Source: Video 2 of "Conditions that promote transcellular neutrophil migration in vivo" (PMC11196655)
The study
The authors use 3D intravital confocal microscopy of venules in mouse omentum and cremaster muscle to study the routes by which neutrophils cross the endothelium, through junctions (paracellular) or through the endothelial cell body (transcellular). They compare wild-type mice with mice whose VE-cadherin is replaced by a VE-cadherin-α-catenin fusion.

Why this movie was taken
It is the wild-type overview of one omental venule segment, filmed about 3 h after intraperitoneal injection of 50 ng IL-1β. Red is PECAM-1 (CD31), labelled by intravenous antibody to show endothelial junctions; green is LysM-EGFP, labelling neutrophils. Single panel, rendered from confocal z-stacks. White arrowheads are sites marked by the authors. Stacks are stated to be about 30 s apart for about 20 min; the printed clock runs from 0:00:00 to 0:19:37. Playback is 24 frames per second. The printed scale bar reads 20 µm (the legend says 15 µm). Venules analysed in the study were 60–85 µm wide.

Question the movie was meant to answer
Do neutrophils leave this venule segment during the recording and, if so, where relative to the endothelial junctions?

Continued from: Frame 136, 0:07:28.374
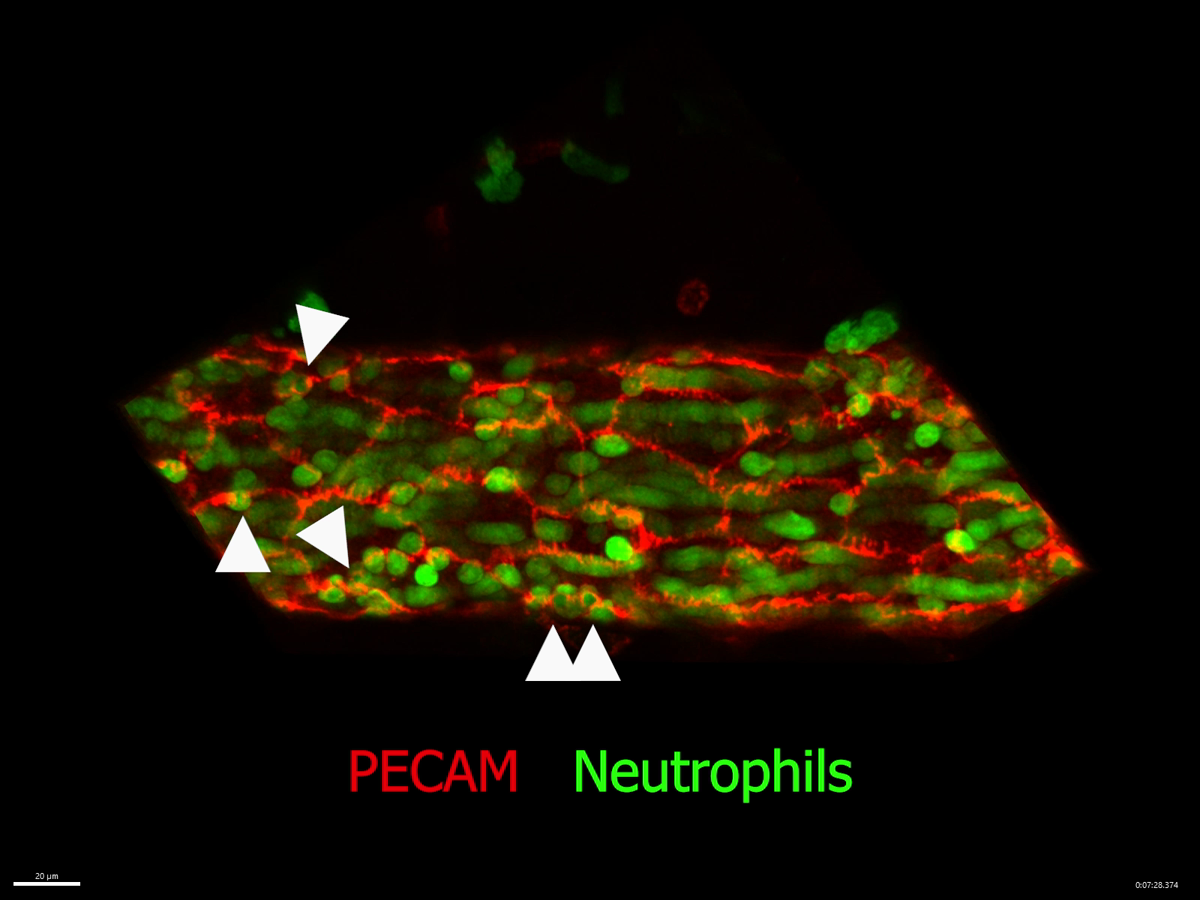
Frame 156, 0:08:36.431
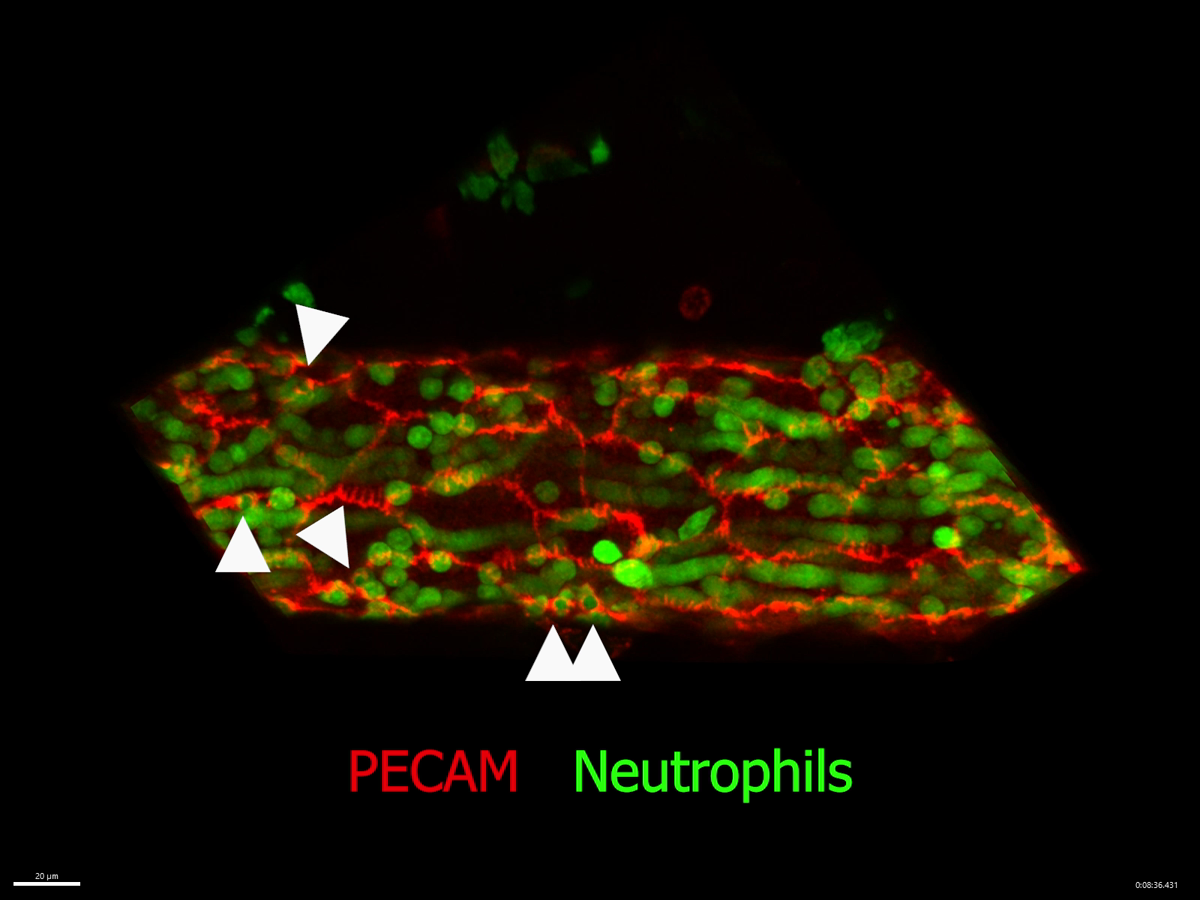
Neutrophils are now passing into several junctions at once. At the left arrowhead the narrow PECAM-1 slit widens to about 4 µm, and the round neutrophil that had straddled it shrinks to a LysM-EGFP lens filling the gap, as if most of its body were already through. The new pore beside the closed middle site widens to about 3 µm. At the neighbouring pair both pores persist at 3–4 µm, and the flattened LysM-EGFP body on the tissue side of the right one lengthens, probably part of a neutrophil beneath the endothelium.

Other arrested neutrophils shift from holding on to crawling. One near a mid-vessel border is round, stays within about 3 µm, and over roughly a minute becomes oval, then spindle-shaped. If it is the same cell, this is the polarisation expected when integrin and chemokine signals direct actin to one end. Two very bright neutrophils each creep about 4 µm in the same direction along fixed PECAM-1 borders; Mac-1-driven crawling or flow-assisted creep would fit.

Near the opposite-wall arrowhead, the outside cluster loosens into several small bodies, without a visible new exit. The far-end cluster compacts beside rounded neutrophils gathered just inside the wall, while the distant tissue group spreads into separate cells, so clustering is reversible.

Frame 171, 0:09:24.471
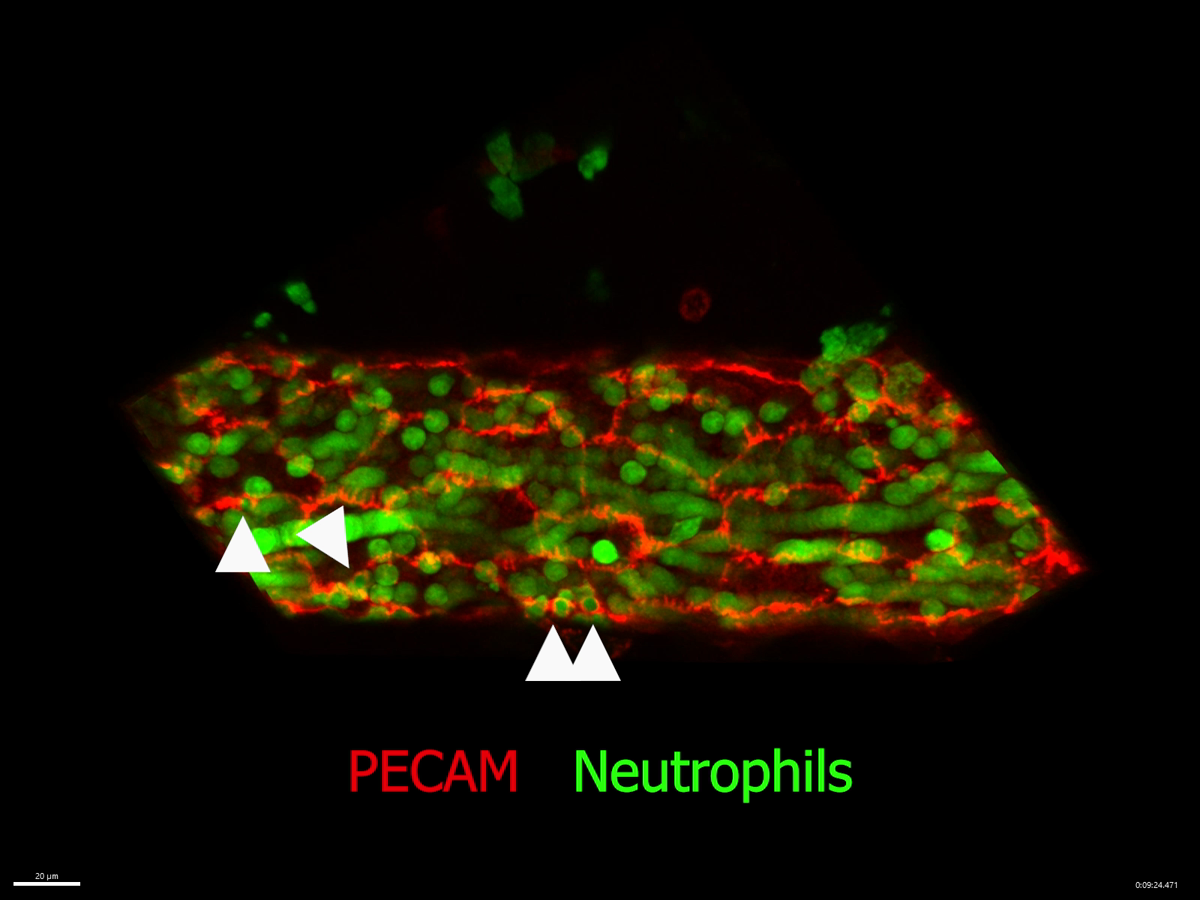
The venule keeps several junctions open while the neutrophil at the left arrowhead nearly finishes its passage. Only a shrinking LysM-EGFP focus remains in the PECAM-1 gap there, and no rounded cell sits over it any longer. At the neighbouring sites both pores hold at about 3–4 µm, and the flattened body stays on the tissue side of the right one. Such persistence suggests a slow or stalled step rather than a brief push through. The pore beside the former middle site is also still open.

Inside, the two very bright neutrophils that had been creeping each stay within about 2 µm, so their adhesion holds. A third, larger bright cell seen beside one of them for a single stack is gone, and a very bright beaded train now runs beneath the arrowheads near the vessel's near end. It could be that cell rolling away, or simply another bright neutrophil passing. The spindle-shaped neutrophil remains, shifted about 4 µm and broader, which strengthens the reading of an adherent cell reshaping itself.

At the opposite wall, the authors withdraw their arrowhead without visible passage. Outside it, a neutrophil stretches a short tail toward the vessel, while the distant tissue group partly regathers, again showing that clustering is reversible.

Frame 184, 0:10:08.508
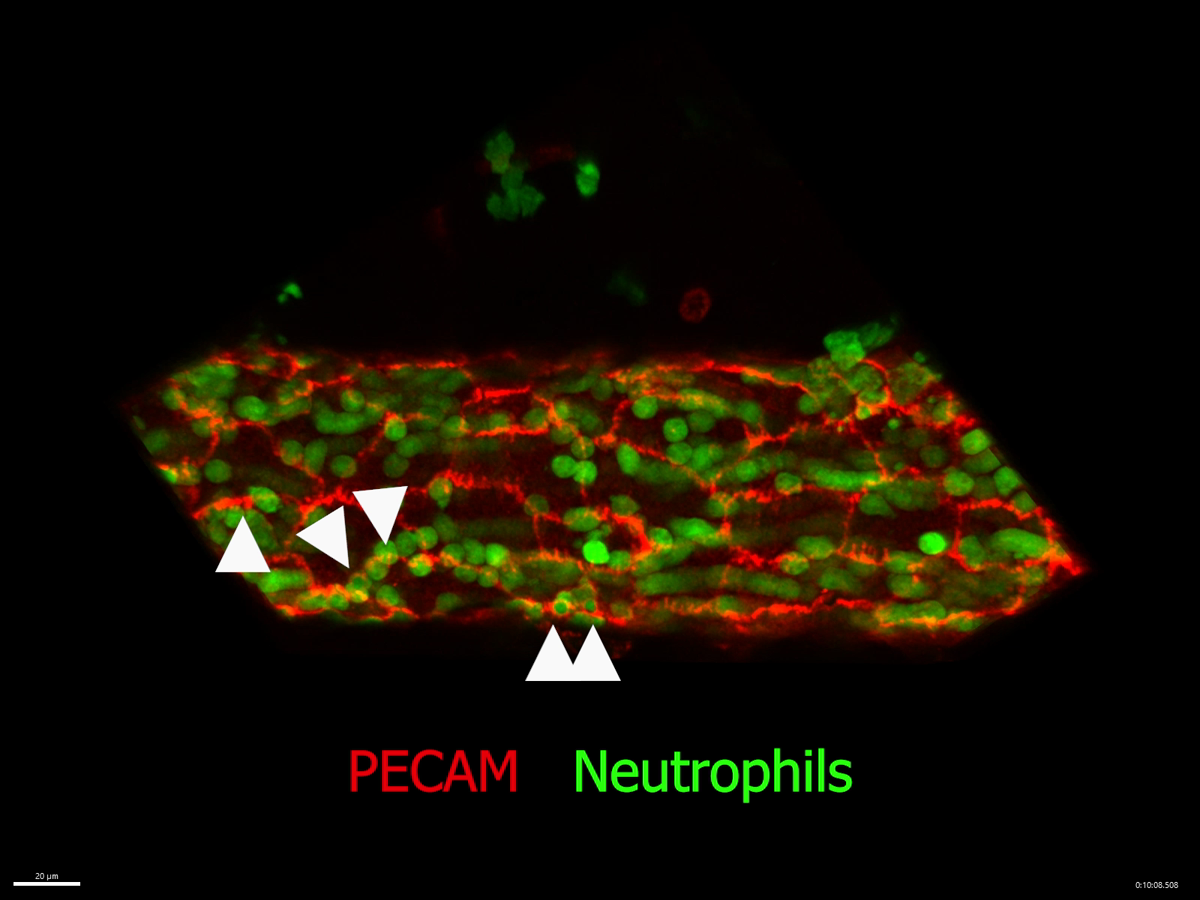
The venule is starting a new junctional crossing near its near end. Rounded neutrophils form a string along a PECAM-1 line there, and beneath one of them, where the authors add an arrowhead, a slit about 2 µm wide appears in the border. The very bright train is gone by the next stack, as expected for a passing cell, so the string is more likely locally arrested neutrophils. Meanwhile the left gap narrows and no rounded cell remains over it.

At the neighbouring sites, the left PECAM-1 pore persists and the right one begins to narrow. The flattened LysM-EGFP body stays on the tissue side of the right pore, which fits a neutrophil lying mostly beneath the endothelium.

Two very bright rounded neutrophils each creep about 3 µm in the same direction while borders stay fixed. The spindle-shaped cell can no longer be followed.

In the tissue, one dim neutrophil travels about 9 µm, while the distant group spreads into several touching bodies, showing continued migration outside the vessel.

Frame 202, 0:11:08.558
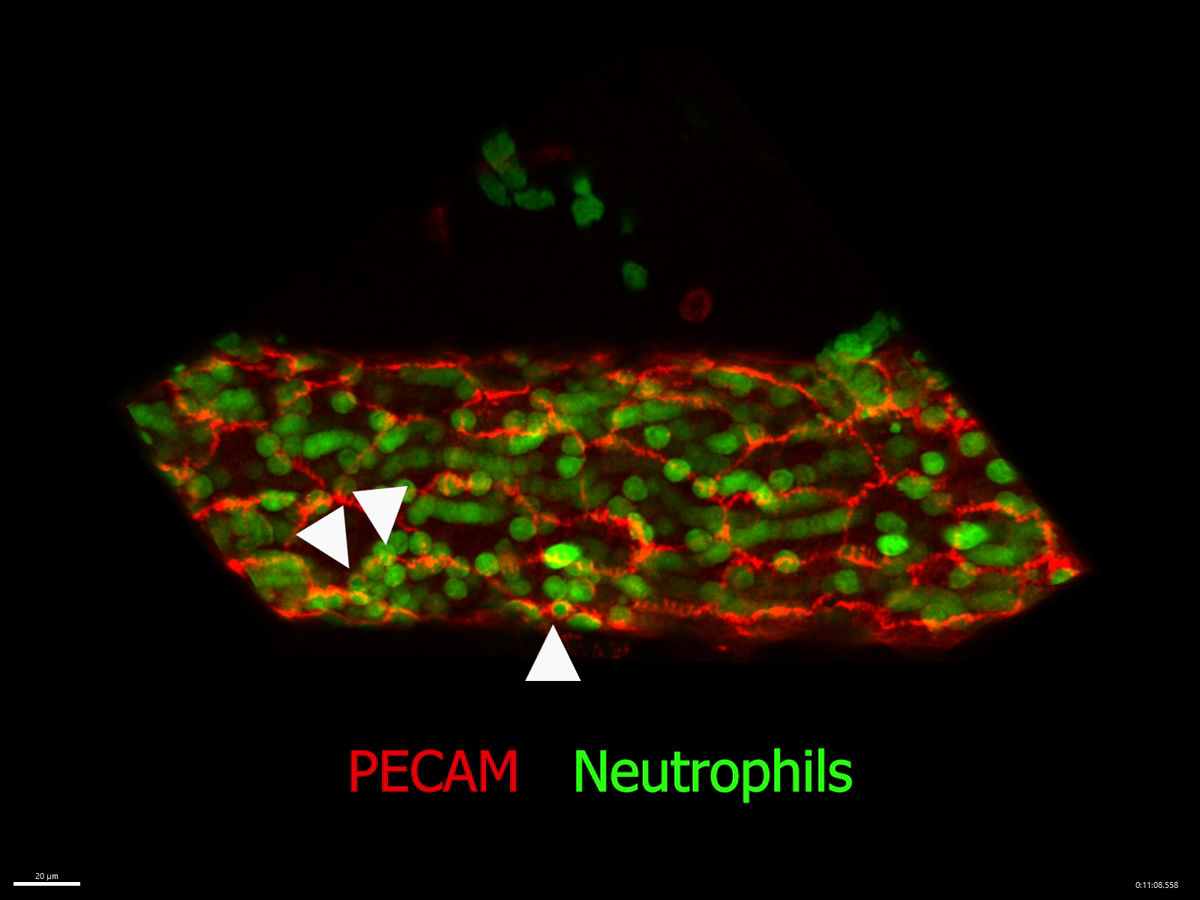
Two junctions close behind neutrophils in this interval. At the right of the two neighbouring sites, the PECAM-1 pore, open since about 5:30, shrinks and disappears while a flattened LysM-EGFP body lies full length along the tissue side of that border, and the authors withdraw their arrowhead. At the left arrowhead near the near end, the gap also seals, its rounded neutrophil is gone, and a dim, spread LysM-EGFP body lies beside the closed border; that mark is withdrawn too. Both fit paracellular crossing, with the junction resealing and the cell spreading beneath the endothelium. Depth is not visible in this projection, so neither cell can be called free in the tissue. The left-hand pore of the pair still rings its focus, so neighbouring crossings run at different speeds.

Inside, the slit under the near-end string stays open, about 2.5–3 µm, with LysM-EGFP in it. The two very bright neutrophils barely move at first, then each shifts roughly 7–11 µm the same way within one stack, one lengthening as it goes. Stop-and-go crawling or a flow-assisted slip would fit.

In the tissue, one neutrophil moves about 9 µm toward the venule and another elongates, then rounds up.

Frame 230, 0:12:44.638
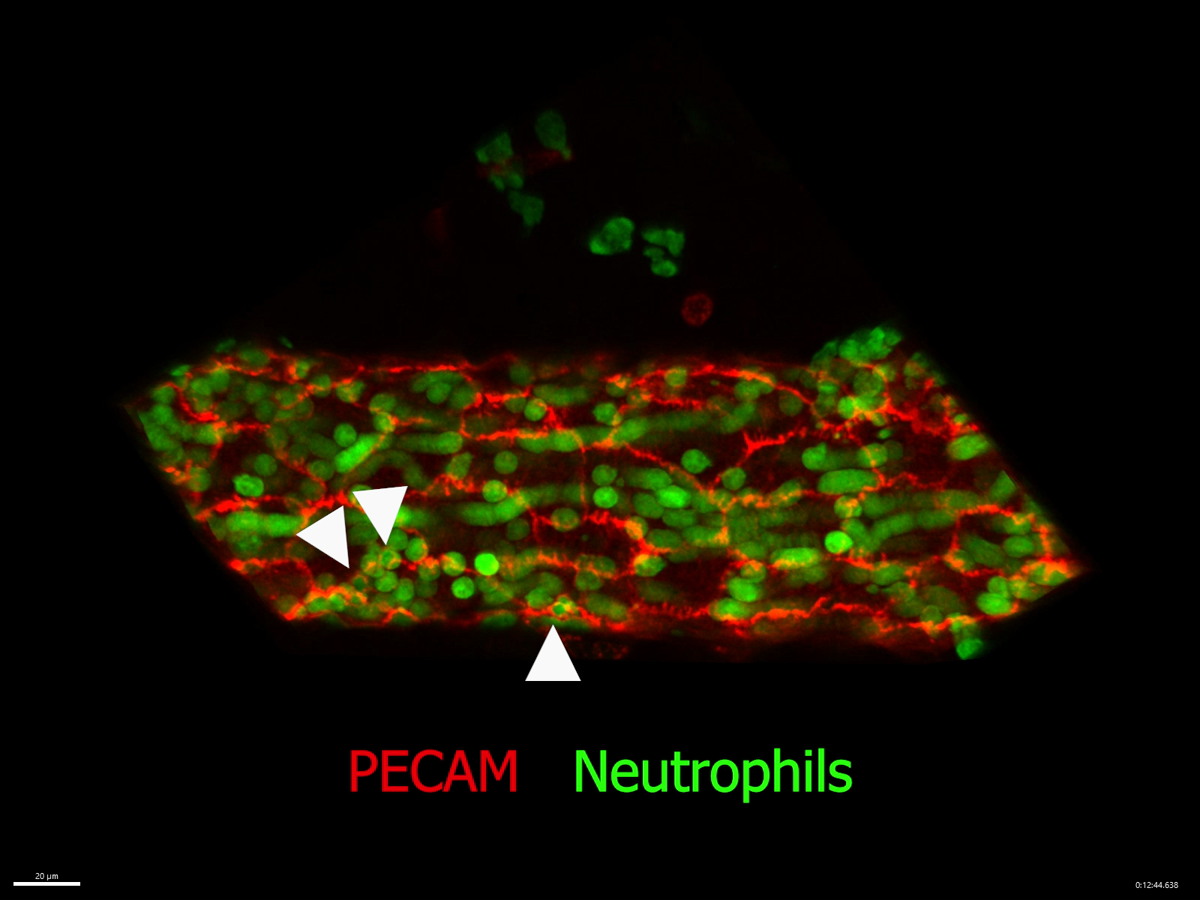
The lower-populated wall now holds several neutrophils on its outer side. The flattened body beside the closed right-hand pore persists, and a second one appears along the vessel edge about 17 µm away, on the other side of the left pore. Both hug the wall, as expected for cells held between endothelium and basement membrane or pericytes. The left pore still rings its focus, about 3 µm wide. At the near-end string, the PECAM-1 slit rounds into a pore of similar width with LysM-EGFP filling it.

The first cell standing clear of this wall appears at no marked site, near the vessel's far end. A small tip lies a few micrometres beyond the PECAM-1 edge, and within about 30 s a full-sized body is there, touching the border. The tip is first seen apart from the wall and no pore precedes it, so it may have migrated in from outside the imaged volume, although an exit remains possible.

Inside, the two very bright neutrophils each move about 14 µm in the same direction within one stack, then slow and hold, staying compact. Their shared timing favours flow-assisted slipping, with renewed adhesion, over independent crawling.

In the tissue, one neutrophil advances roughly 13 µm toward the venule while another leaves the distant group trailing a short tail.

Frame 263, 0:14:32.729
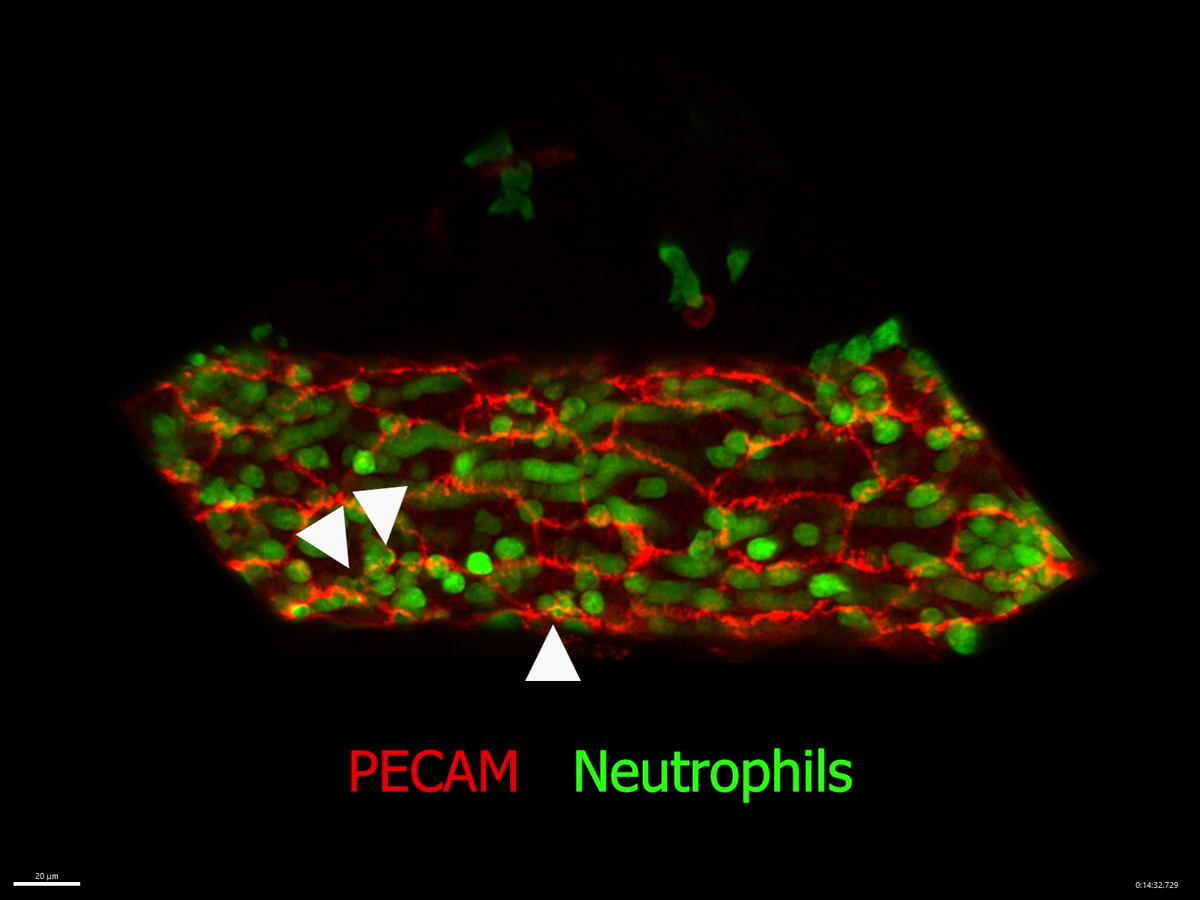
At the near-end string the venule is moving a neutrophil through its junction. The PECAM-1 pore reaches about 3.7 µm, while dimmer LysM-EGFP signal spreads to one side of it over the neighbouring endothelial cell, as expected if the front is extending beneath that cell. The adjacent marked pore narrows to about 2 µm. At the long-marked site, the left pore and its focus persist, then shrink as rounded neutrophils gather beside them; the flattened bodies on either side stay against the outer wall.

The far-end outside neutrophil rounds up and stays against the outer PECAM-1 border, drifting about 3 µm back toward it. Its origin is still unknown.

Inside, one very bright neutrophil travels roughly 23 µm toward the near end while another shifts only 2–3 µm, leaving room for crawling at individual speeds. At the far tip, rounded neutrophils abruptly pack within one PECAM-1 outline, probably through local capture or slowed flow; one stack cannot show whether they stay.

In the tissue, a neutrophil stretches toward the venule and merges in projection with part of its lobed neighbour, which was probably two cells. The joined body reaches a small PECAM-1 ring, perhaps a capillary or labelled cell, while the remainder moves away.

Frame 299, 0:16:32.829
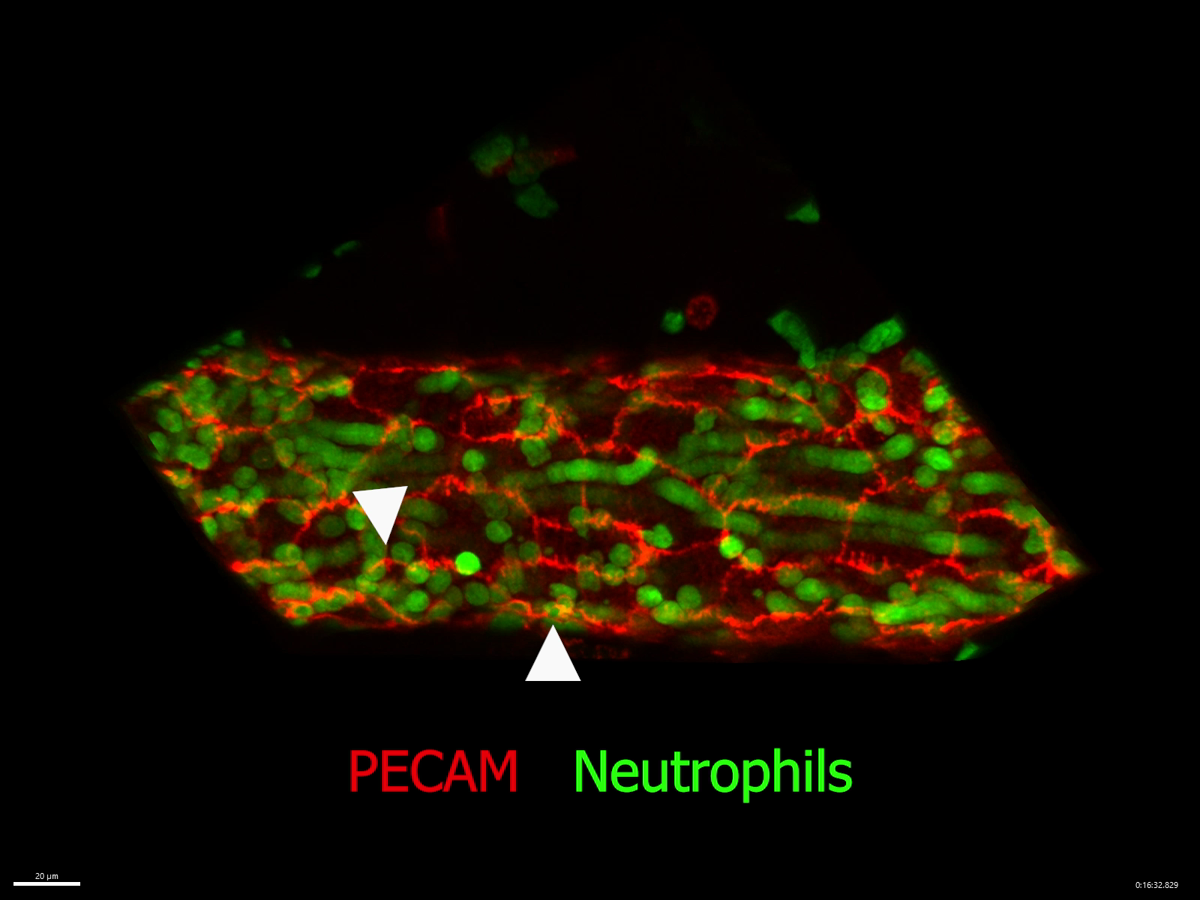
The venule completes two more junctional passages near its near end. The pore nearest the former middle site has sealed by about 15:30, when the authors withdraw its arrowhead. The pore under the near-end string, open since about 10:00, has closed by the latest stack, and a dim elongated neutrophil about 14 µm long, faintly outlined by PECAM-1, lies spread against the adjacent endothelial cell. This sequence of rounded cell, pore, spreading body and resealed border is the clearest paracellular crossing here. At the long-marked site the left pore stays small and flattened bodies remain along the outer wall, while the far-end outside cell shrinks to a sliver, probably flattening or leaving the imaged volume.

Inside, the packed group at the far tip disperses within about 40 s, so it was not a lasting capture. One very bright neutrophil creeps about 4 µm and another about 9 µm in the same direction, fitting adhesive crawling at individual speeds.

Outside, the two overlapped tissue cells part across the small PECAM-1 ring. One elongates, moves about 20 µm in a minute and touches the far-end cluster, while the other rounds up beside the ring. LTB4 from the cluster could guide this approach, but a nearby neutrophil travels about 25 µm obliquely away, so no single cue governs them all.

